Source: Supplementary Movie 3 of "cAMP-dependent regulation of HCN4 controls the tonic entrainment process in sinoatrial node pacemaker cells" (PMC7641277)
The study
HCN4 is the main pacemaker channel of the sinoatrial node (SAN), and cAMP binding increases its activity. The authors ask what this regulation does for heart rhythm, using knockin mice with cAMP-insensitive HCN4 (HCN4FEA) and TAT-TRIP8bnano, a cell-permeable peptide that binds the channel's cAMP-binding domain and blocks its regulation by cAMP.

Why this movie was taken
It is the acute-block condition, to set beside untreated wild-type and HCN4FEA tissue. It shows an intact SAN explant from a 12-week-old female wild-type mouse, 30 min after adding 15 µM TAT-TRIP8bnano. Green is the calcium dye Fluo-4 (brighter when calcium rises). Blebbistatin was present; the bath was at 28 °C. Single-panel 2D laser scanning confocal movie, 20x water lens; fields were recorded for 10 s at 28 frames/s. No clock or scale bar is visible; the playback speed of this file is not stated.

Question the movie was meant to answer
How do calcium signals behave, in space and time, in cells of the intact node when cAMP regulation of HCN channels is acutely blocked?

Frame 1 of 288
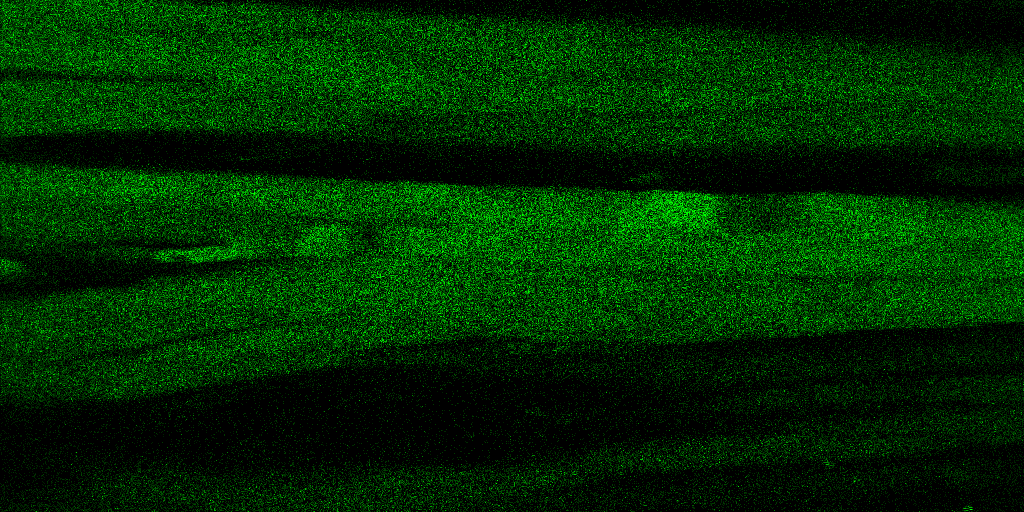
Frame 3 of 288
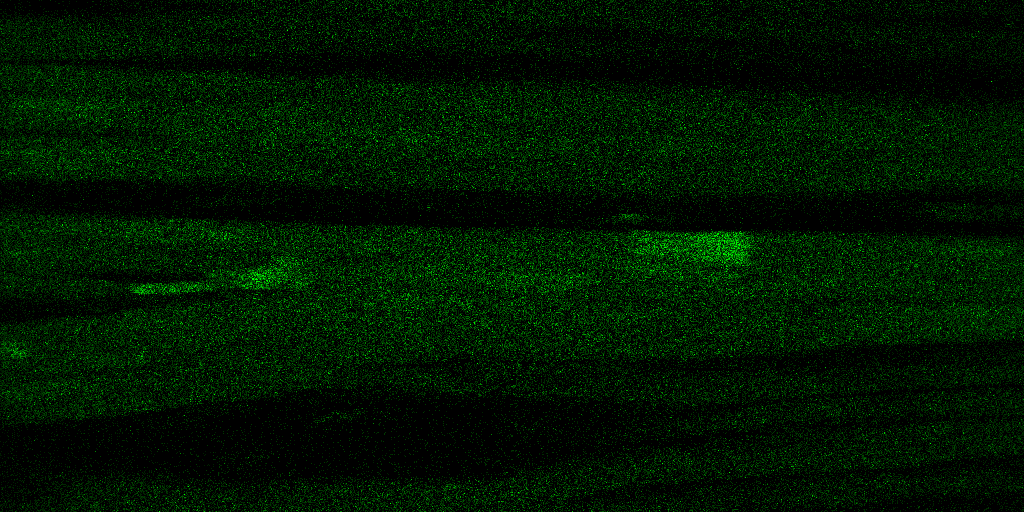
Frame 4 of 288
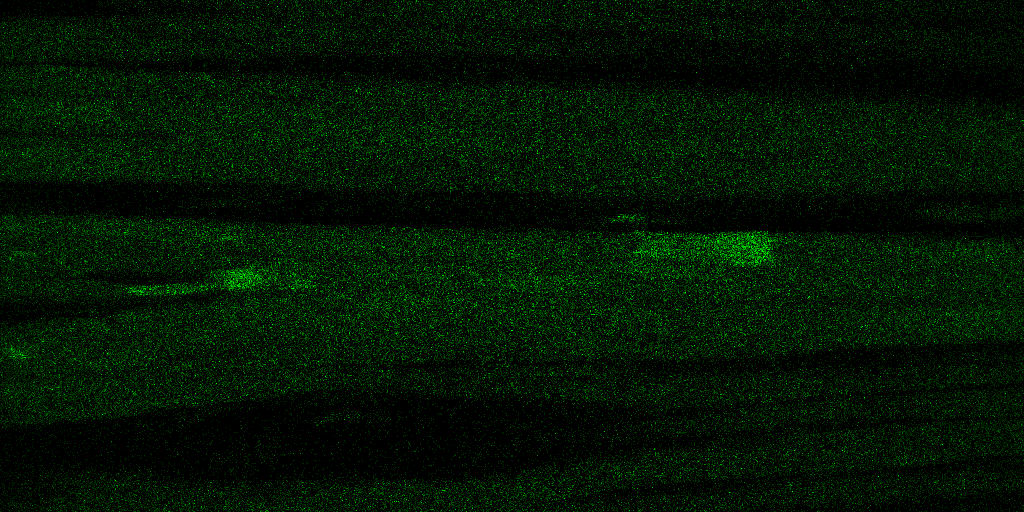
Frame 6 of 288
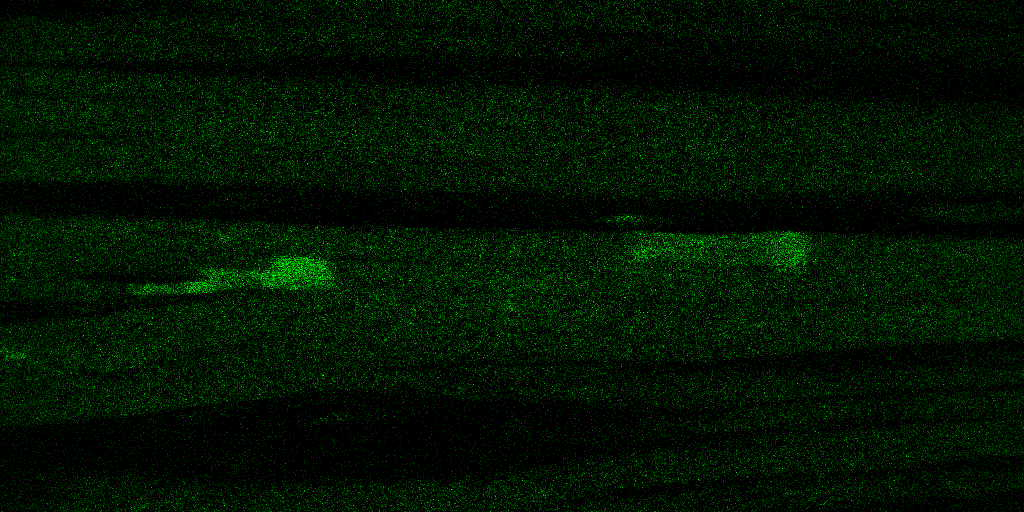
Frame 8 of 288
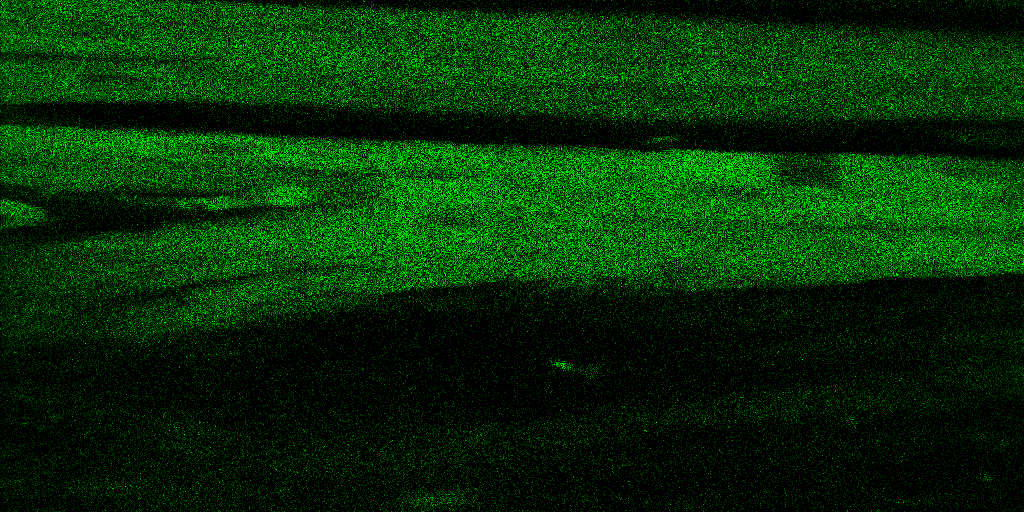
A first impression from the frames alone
Self-perpetuating loop: partial beat, wave into the failed stretch, then another partial beat. Seen: frames 1 and 52 both show a bright segment abutting a dark stretch during a shared transient. In each case a sharp front then leaves the bright part and enters the dark stretch (frames 3 to 6; 53 to 57, sampled at 55), and the following beat (8, 59) leaves a dark patch further along. The gaps in frames 8 and 59 were not followed by a similar clear wave (frames 11 and 62 show only a faint stretch), so the loop ends. Inference: the unreleased stretch keeps a loaded store, and the bright-dark border acts as the trigger, a small calcium version of re-entry over successive beats. This is a different origin from waves that start spontaneously at the fleck.

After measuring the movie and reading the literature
Calcium waves make the next heartbeat skip segments
In two cells of one wild-type sinoatrial node treated with a peptide that blocks cAMP control of HCN channels, stretches that have just been swept by a calcium wave fail to respond to the next beat until about 110 to 160 ms have passed; in one cell a new wave often follows behind, but whether the beat triggers that wave is not shown.

First, what is missing. No test separates beat-triggered follow-up waves from the cell's own 5-7 frame rhythm, and one event speaks against a trigger: the cell re-released at frame 222.5, five frames after its last wave and before the beat. There is no voltage, store or washout measurement.

The first reader's pictures are right. After correction for beat motion, a front leaves a bright segment and enters a dark stretch in frames 1-6 and 52-57, and the following beat leaves a gap further along.

The reading of the dark stretch is not right. In frame 52 it is not tissue that failed while loaded: a wave had released it one to three frames before the beat. The predecessor of frame 1 lies before the movie. Over all beats, whether a bin of the edge cell answers depends on time since its last release: 0 of 79 bin-beats at 1.2-2.5 frames, about 40% at 3.5-4.5, 123 of 123 at 5-6. At 28 frames/s that is recovery near 150 ms. The figure falls to 86% at 7-9 frames, probably a window effect that I did not retest. The second cell follows the same rule with faster recovery. So 2 of 2 cells, one preparation. The association is seen; its mechanism is inferred.

Follow-up waves are less secure. In the edge cell they came at once in 7 of 10 beats preceded by an early wave and 0 of 12 preceded by a late one, with the cut chosen afterwards. Beats 43.4 and 224.3 had none. Four of the seven continue from the beat-released segment, as the first reader proposed; three start in the interior, where an independent rhythm of about five frames predicts the same timing. The longest chain, frames 139-160, has three fronts and a last short one. In the second cell only 1 of 4 episodes gave a travelling second wave. Follow-up and seed speeds overlap. No closed circuit is seen.

Other movies do not clearly repeat it: 0 of 5, with a weak hint in Movie 2.

The paper reports the waves; Fig. 6a appears to mark these two cells, and 6d plots out-of-phase signals, but the interaction is in neither Fig. 6 nor the passages read. The edge cell released fully in 15 of 41 beats and partly in 26, which sits poorly with signals unrelated to neighbours, a statement the paper makes in its HCN4FEA passage. The nearest opened work, on late sparks and ripples, already has late release from sites recovered early. What is left is a new setting for a known principle.

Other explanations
1. First reader's loop: dark stretch unreleased and loaded, border is the trigger. FOR: fronts enter the stretch; 4 of 7 follow-ups continue from the beat-released segment. AGAINST: every follow-up case with a visible predecessor shows the stretch had just been released (frame 1 cannot be judged); 3 of 7 start in the interior. As stated about 10%; border triggering without the loaded store stays open.

2. Independent spontaneous waves on a 5-7 frame rhythm. FOR: starts at 46.9 -> 51.4, 212.5 -> 217.5 and 234.7 -> 239.7 are 4.5-5 frames apart, so a seed about 4-5 frames ahead of a beat would put its successor near that beat with no trigger; 217.5 -> 222.5 repeats the interval with no intervening beat. AGAINST: in the 4 border cases the left segment releases with the tissue beat and the front continues from it. About 60% for the interior cases, about 30% for the border cases. Compatible with the refractory rule.

3. Motion, focus or overlap artefact. AGAINST: adjacent tissue is bright in the same frame; fronts move in still frames; gap follows the wave track. About 3% for the edge cell; the left cell was aligned by rigid shift only.

4. Closed-path re-entry. AGAINST: no circuit seen; chains fade in 2-4 fronts. About 3%.

5. Cell nonfiring and its beat signal only neighbour haze. AGAINST: gaps fall to about 42-54 with neighbour 89-111, and 15 of 41 beats release all 17 bins. Calcium alone does not prove action potentials. About 10%.

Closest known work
Nearest opened: PMC5796647 (by keyword), late Ca2+ sparks and ripples in isolated rabbit ventricular cells. Same: sites not activated or recovered early from refractoriness release late after a beat; short propagating fragments about 114 um/s; 145 ms mean delay between repeats. Differs: microscopic, ventricular, on the falling transient; no wave-made gap or sequence across beats.

PMC9067505 (opened by keyword): S1-S2 refractoriness of SR release in rabbit atrial myocytes. Same: restitution of release. Differs: paced, alternans, no wave-beat interaction in passages read.

PMC6062622 (opened by keyword): waves between stimulated beats and refractoriness in rat trabeculae. Differs: no subcellular gaps or partial beats in passages read.

Abstract openings only: PMC3563653, PMC9855423, PMC5612473. Source: PMC7641277 (opened).

Left as new: only the description, in node tissue, of wave-made gaps at beats (2 cells) with repeated follow-up waves (1 cell). Absence from 10 keyword searches is weak evidence.

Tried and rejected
Repeated or spliced frames: none. Motion artefact: rejected for the edge cell. Loaded, unreleased stretch: rejected where a predecessor is visible; frame 1 cannot be judged. Closed-path re-entry: not seen. Movies 1 and 2 pixel search for fill-in after gaps: 2.4% against 0.6% in Movie 2, 1.0% against 1.0% in Movie 1; not validated on the main movie, so neither positive nor a true negative. First restitution table mixed wave upstrokes with beats at short lags; checks replace it. Withdrawn from my first version: four second waves in the left cell (1 of 4 travels), the 3.6-6.3 frame lead as a rule without exceptions, and slower follow-ups as a clear difference (ranges overlap).

